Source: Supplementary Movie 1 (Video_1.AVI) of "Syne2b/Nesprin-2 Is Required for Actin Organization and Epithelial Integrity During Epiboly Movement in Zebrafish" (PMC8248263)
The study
The authors use CRISPR/Cas9 to make a zebrafish line with a deletion in syne2b, the gene for a giant protein (nesprin-2) that links the nucleus to the actin cytoskeleton. They compare wild-type embryos with embryos lacking normal maternal and zygotic Syne2b during epiboly, the spreading of the blastoderm over the yolk cell.

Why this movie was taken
It is the wild-type reference for a matching film of mutant embryos. The file is matched by its number and by the absence of the arrows described for the mutant film; no label in the two frames seen names the genotype. It shows the enveloping layer (EVL), the superficial single layer of cells, in a live embryo mounted in agarose, filmed at 70% epiboly. Green is LifeAct-GFP, which labels F-actin. Single panel, 12 frames; the methods give 5 min intervals for about 1 h. No clock or scale bar is visible in the frames seen.

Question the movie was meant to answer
How are F-actin and cell shape arranged in the EVL of a wild-type embryo during epiboly, and do they change over the recording?

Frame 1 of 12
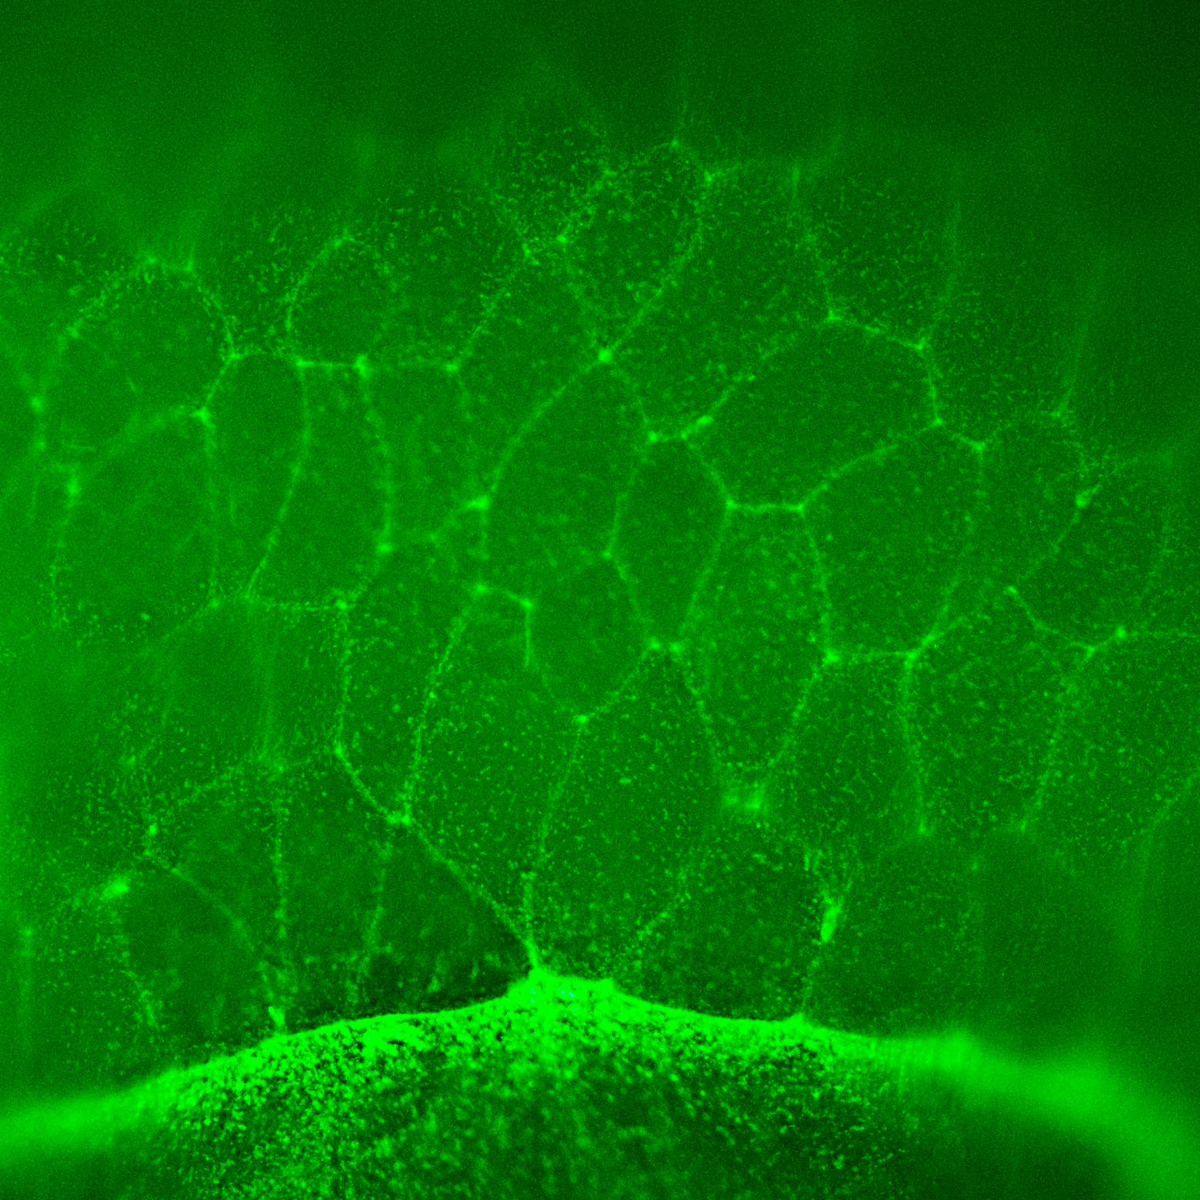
The enveloping layer (EVL) is a thin epithelial sheet that is tightly attached at its vegetal margin to the yolk syncytial layer of the yolk cell. From other zebrafish work, actomyosin in this syncytial layer helps tow the sheet over the yolk, by contraction around the circumference and by actin flow against it, while EVL cells flatten, stretch and rearrange to cover more surface. Nesprin-2 ties nuclei to actin, so this presumed wild-type film sets the normal F-actin and cell-shape pattern against which embryos lacking normal Syne2b can be judged.

At this stage the sheet is continuous, with broad, mostly polygonal cells outlined by thin cortical F-actin. LifeAct brightens at many vertices, where several cells meet and tension is probably shared, and fine puncta across the cells probably mark small apical actin structures. By far the strongest F-actin forms a band at the margin, with a dense punctate zone on its yolk side, fitting the contractile syncytial actin. The margin peaks animalward where one large cell meets it along a short, intensely labelled edge, suggesting local resistance to pulling or a narrowing marginal contact. Several cells near the margin are elongated toward it, consistent with vegetal tension, but one frame cannot show movement or force.

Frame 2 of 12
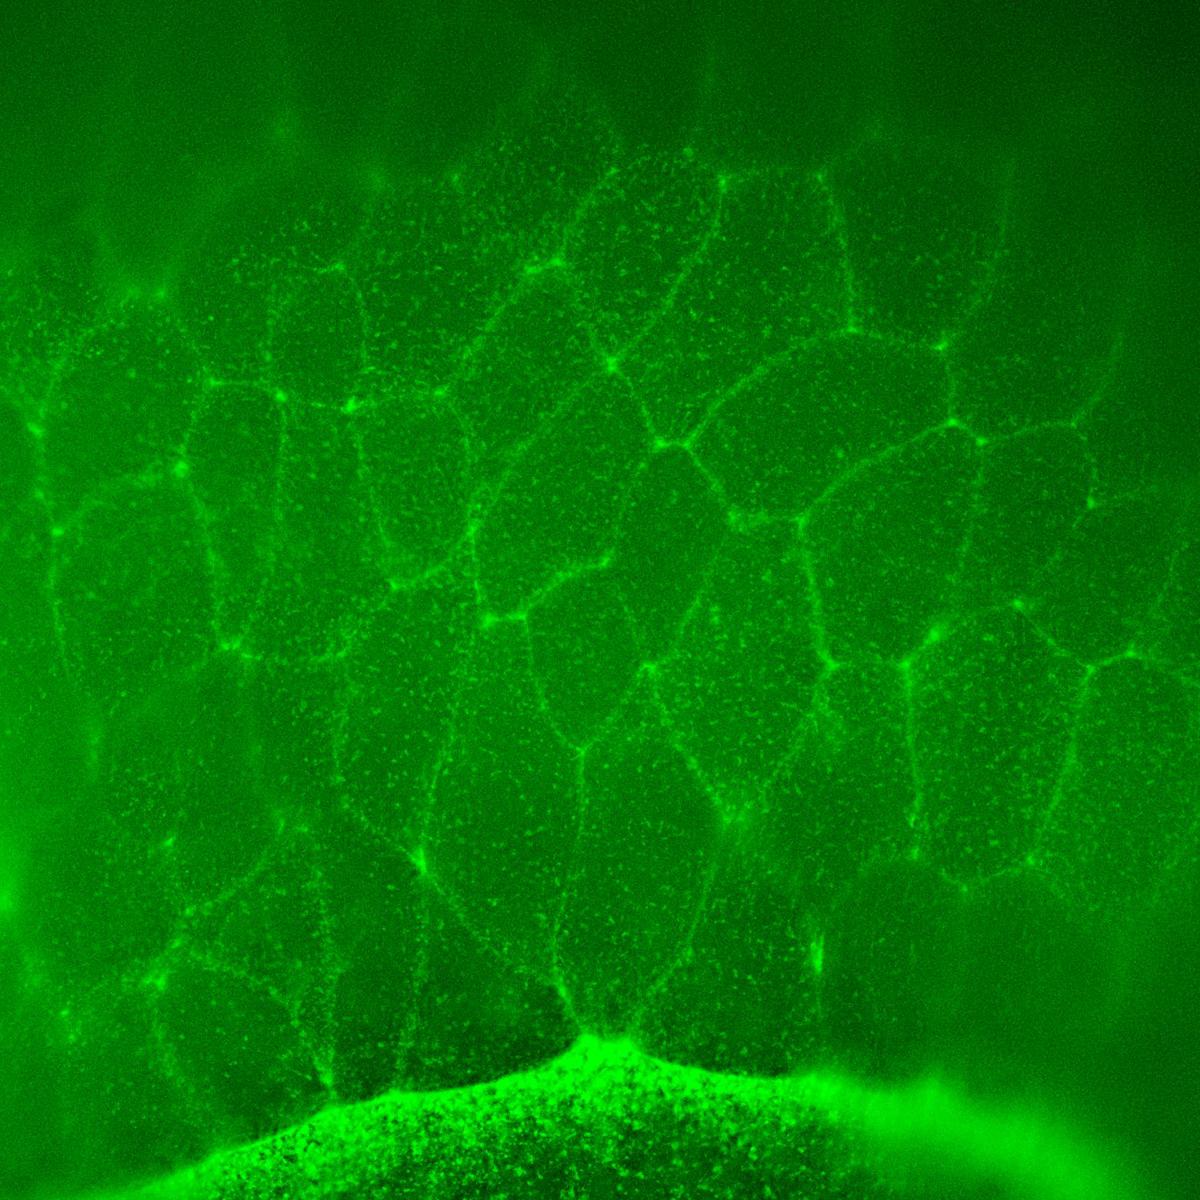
The syncytial margin advances over the yolk faster than the EVL cells behind it, so the sheet stretches along the animal-vegetal axis. In the central file of cells, vertices far from the margin barely move, those nearer shift progressively more and the margin moves furthest, lengthening this stretch by roughly a tenth in one interval. Some sideways drift suggests the embryo also turned slightly, but drift alone would not readily produce this gradient.

The central marginal cell's contact with the syncytial layer narrows to about 60% of its former width, keeping its intense F-actin; the peak advances with the rest of the margin, so it is not a fixed anchor. Actomyosin is probably shortening this edge. In other zebrafish work, cells leave the margin as epiboly proceeds (PMC13139408). This cell is still attached, but one flanking neighbour already ends just short of the margin, and the junction that separates it from the syncytial layer lengthens clearly, so that neighbour is being left behind. Above the central cell, two neighbouring vertices draw together into one, hinting at junction remodelling, while the sheet stays continuous.

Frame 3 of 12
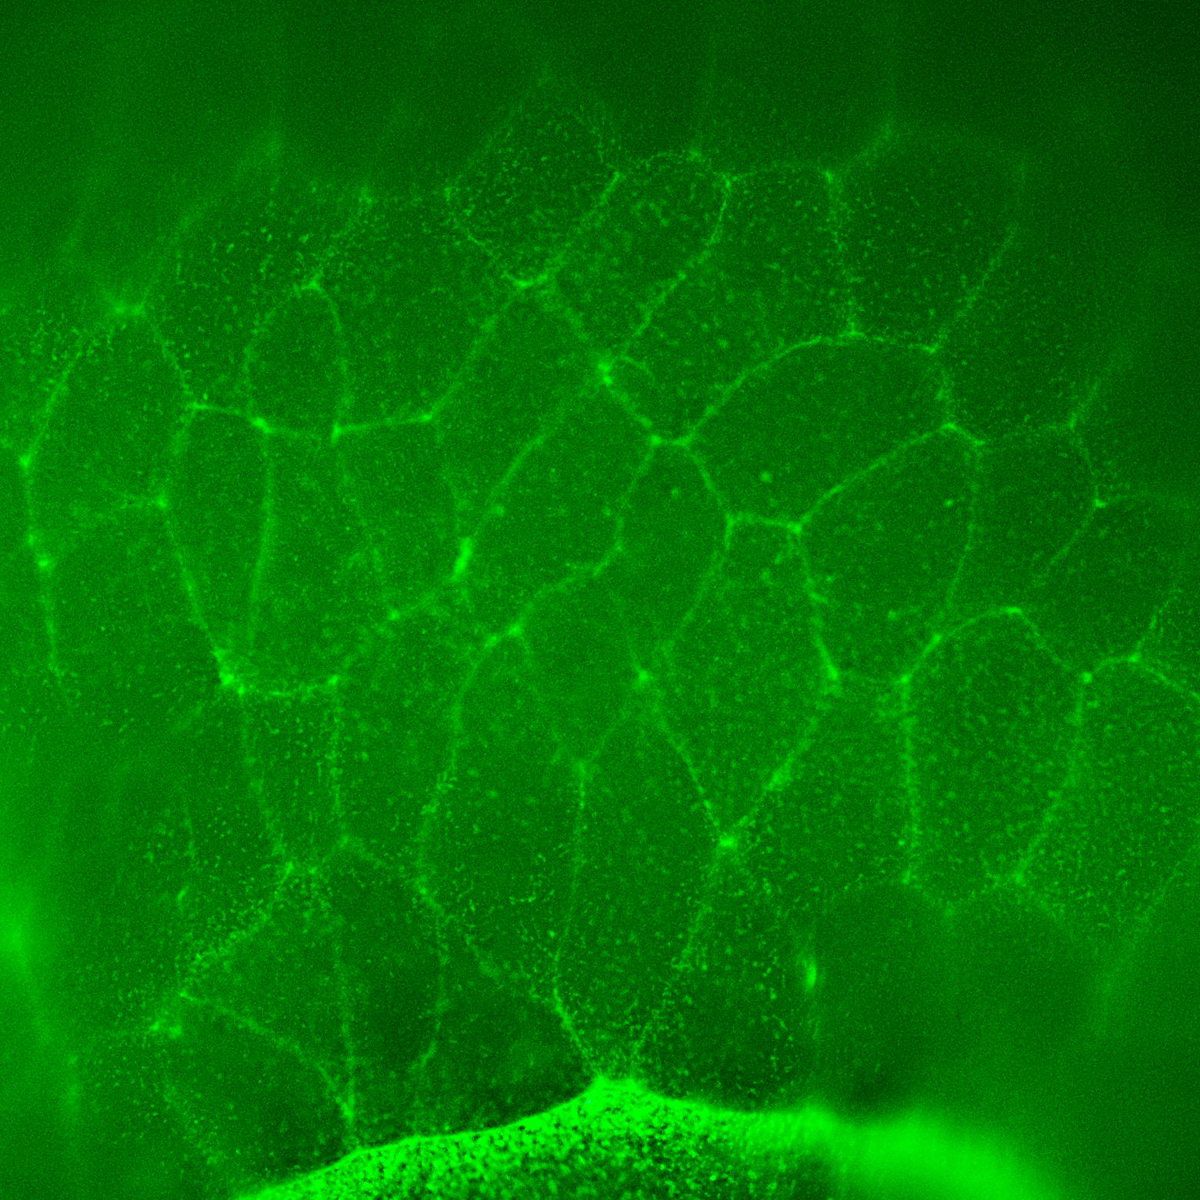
The syncytial margin keeps towing the EVL vegetally, and the sheet absorbs the pull by stretching rather than tearing. In the central file, high vertices barely move, those nearer the yolk shift progressively more and the margin again moves furthest, lengthening the file by about 7%. Vertices on one flank also slide vegetally while those on the other hardly shift, so slight embryo rotation probably adds to the displacement but does not explain the central gradient.

The central marginal cell goes on narrowing its contact, by about 30%, somewhat less than the 40% lost before, and its F-actin remains intense. Its flanking neighbour falls further behind: the junction between that neighbour's tip and the margin lengthens by about half, so the cells on either side of it gain contact.

Beside the central file, a short transverse F-actin-rich edge above another marginal neighbour, already shrinking, closes to a single bright spot, while higher up a four-way meeting point becomes a short, F-actin-rich segment. This suggests local junction remodelling, but no neighbour exchange is complete yet. Puncta sharpen near the margin and blur higher up, so a focus shift could account for their apparent redistribution.

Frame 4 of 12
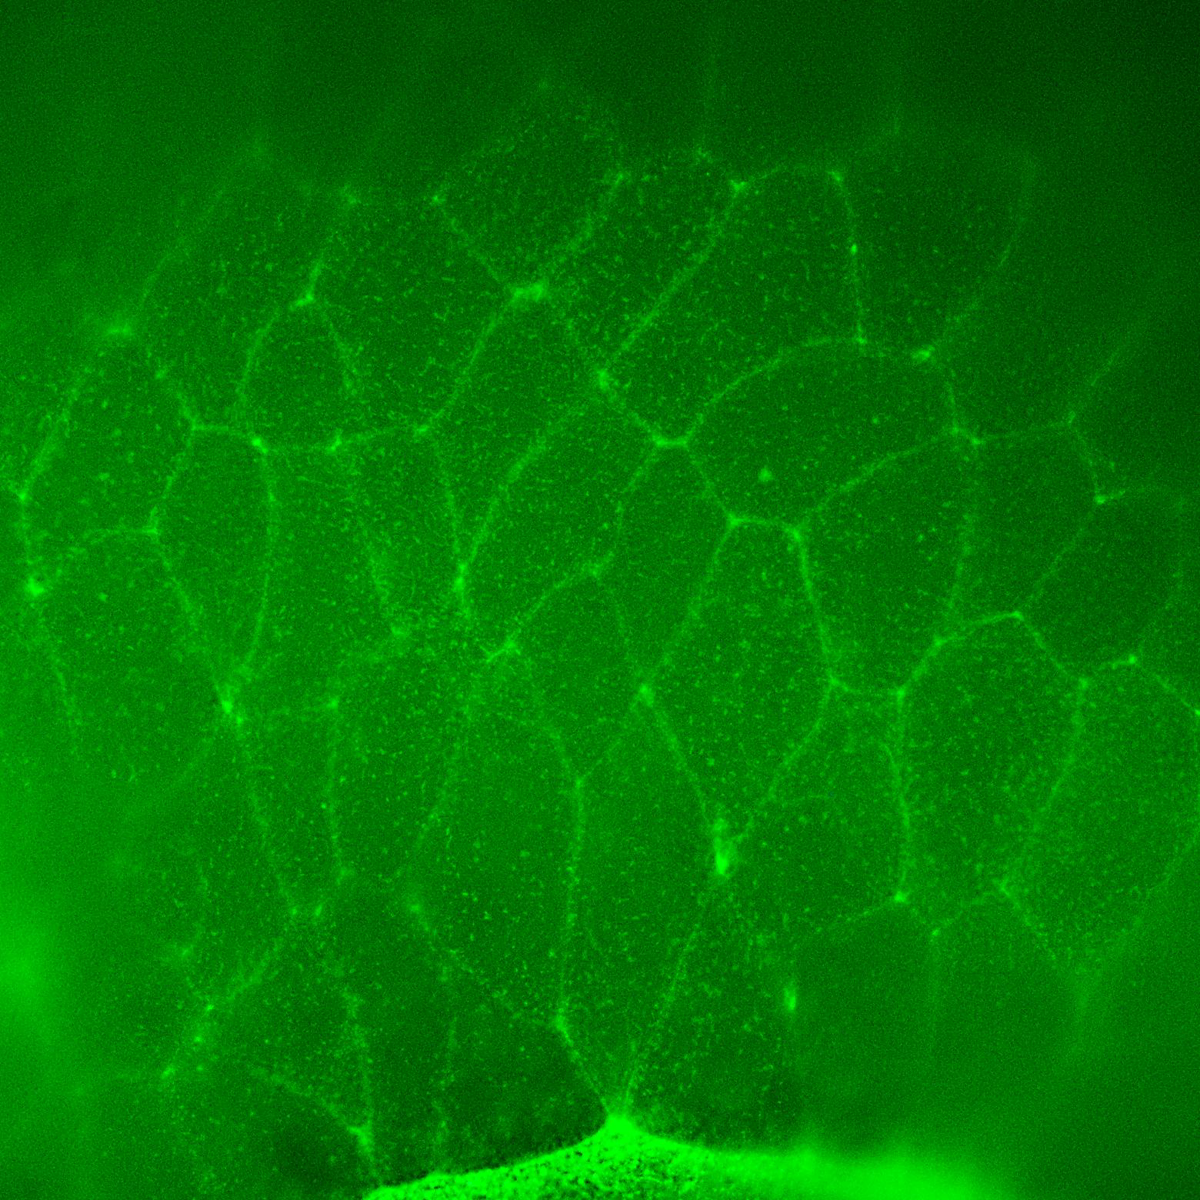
The central marginal cell pulls its contact with the syncytial layer down to almost a point. The loss, roughly 40% of the remaining width, is much like that in the two earlier intervals, so the edge shortens progressively, probably through actomyosin contraction along this F-actin-rich border. The cell's two side junctions now nearly meet at the margin, so its vegetal end is a tapered tip, but no gap separates it from the syncytial layer: it has not clearly left. Its flanking neighbour has: a bright three-way vertex now marks that cell's tip well above the margin, and the junction below it is about three times its length in frame 1.

The margin still advances more than the sheet above it, stretching the central file by another 5–6% while its upper vertices hold almost still. One flank keeps sliding vegetally, as with the slight rotation noted before.

Beside the file, the F-actin spot left when the transverse edge closed now draws out into a brighter streak along the animal-vegetal axis. Shrinking across the sheet and then opening along it is how a neighbour exchange begins, although a reinforced, loaded vertex could look similar.

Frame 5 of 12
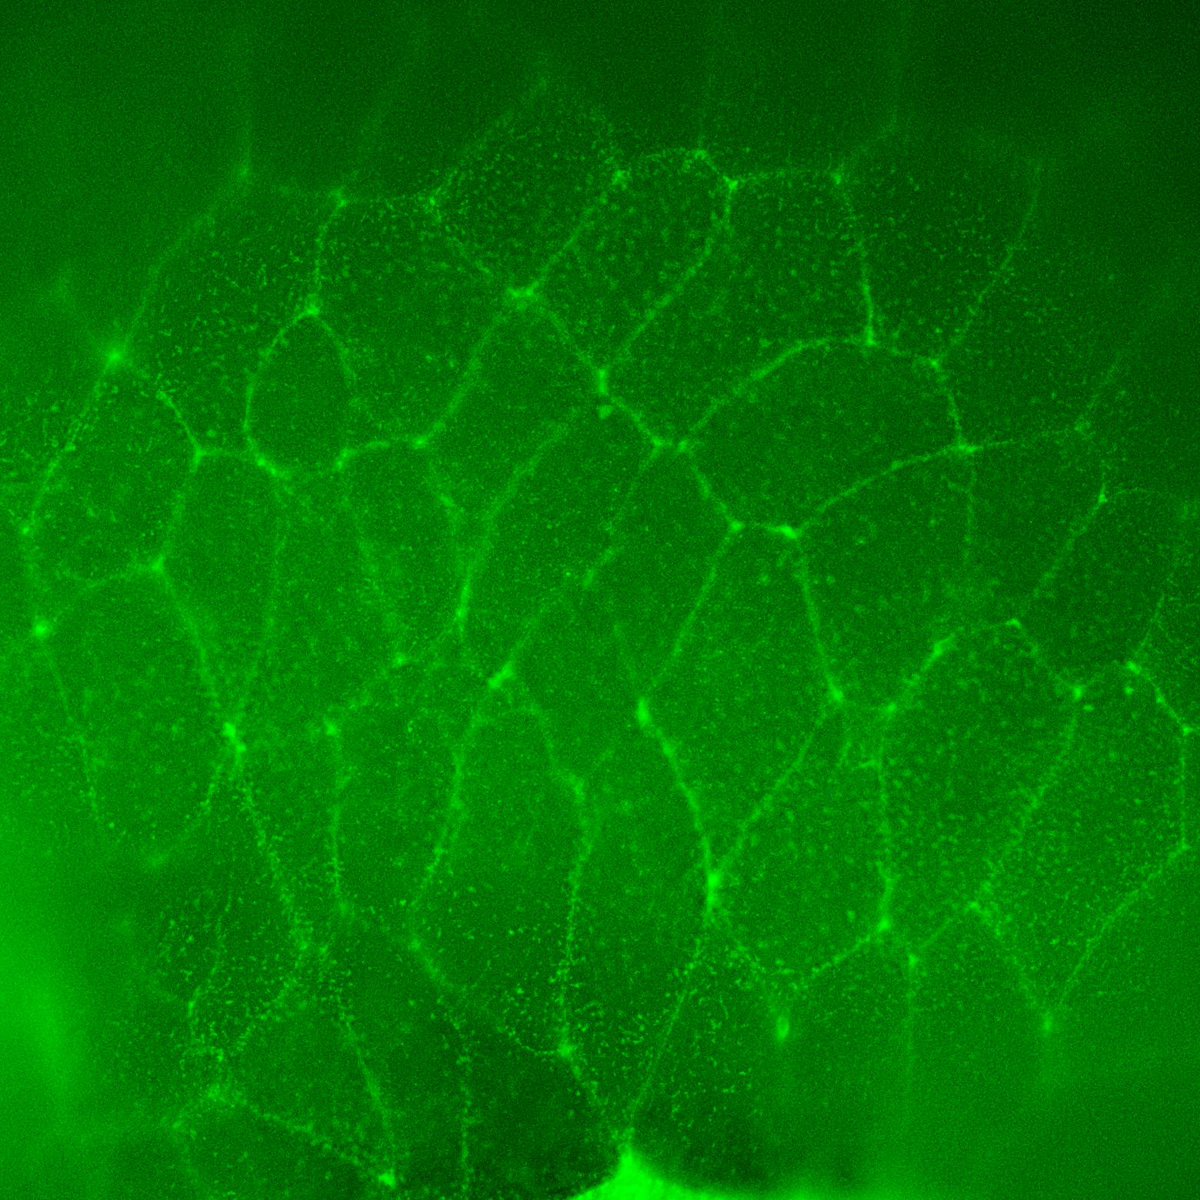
The EVL near the margin now narrows around the embryo while still lengthening toward the vegetal pole. Junctions on both flanks shift inward toward the central file as they move vegetally, whereas higher ones hardly converge, as expected when a sheet past the equator is towed onto a shrinking circumference. The central file lengthens by another 5% or so, again mostly in its lower part.

The central marginal cell still ends in a tapered tip beneath which the syncytial F-actin is drawn into a sharper cusp. Its side junctions seem to meet just above that cusp, so its neighbours may be starting to touch beneath it, but detachment is not resolved.

The streak at the vertex farther up now looks like a short F-actin-rich segment with paired junctions spreading from each end. This favours a short junction over a simple loaded vertex. Nearby, a transverse junction shortens by about a fifth, probably through local actomyosin contraction that helps cells lose width.

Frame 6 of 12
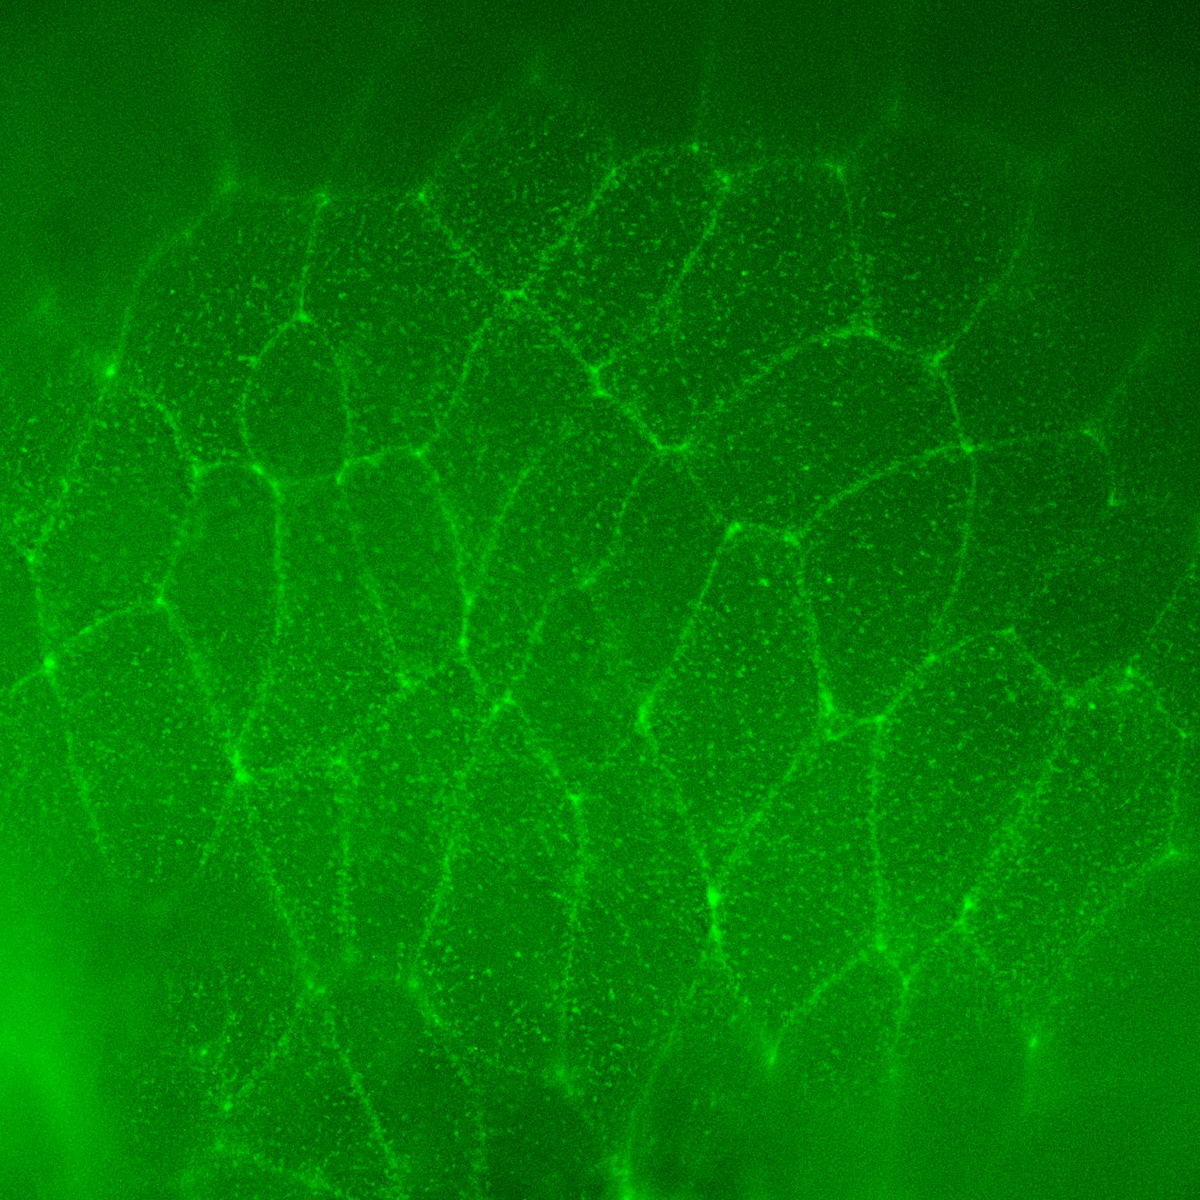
The EVL now lengthens a new contact between cells, a local way of letting a sheet grow narrower and longer as it is towed. The short F-actin segment to one side of the central marginal cell extends along the animal-vegetal axis, its two ends now showing as separate bright spots. It lies between the central marginal cell and its flanking neighbour, pushing apart the cells above and below. At this same place a transverse edge between those two cells shrank to a spot over the first three frames, so this is a neighbour exchange: one contact closed across the sheet and another is opening along it.

Vegetal stretching continues: upper central vertices hardly move, while lower ones shift clearly toward the yolk and those on both flanks converge. One flank still moves more, so rotation probably contributes.

The syncytial band has almost left the field, so its lost signal does not mean actin loss, and the central marginal cell's detachment remains unresolved. Sharper puncta across the upper sheet probably reflect focus.

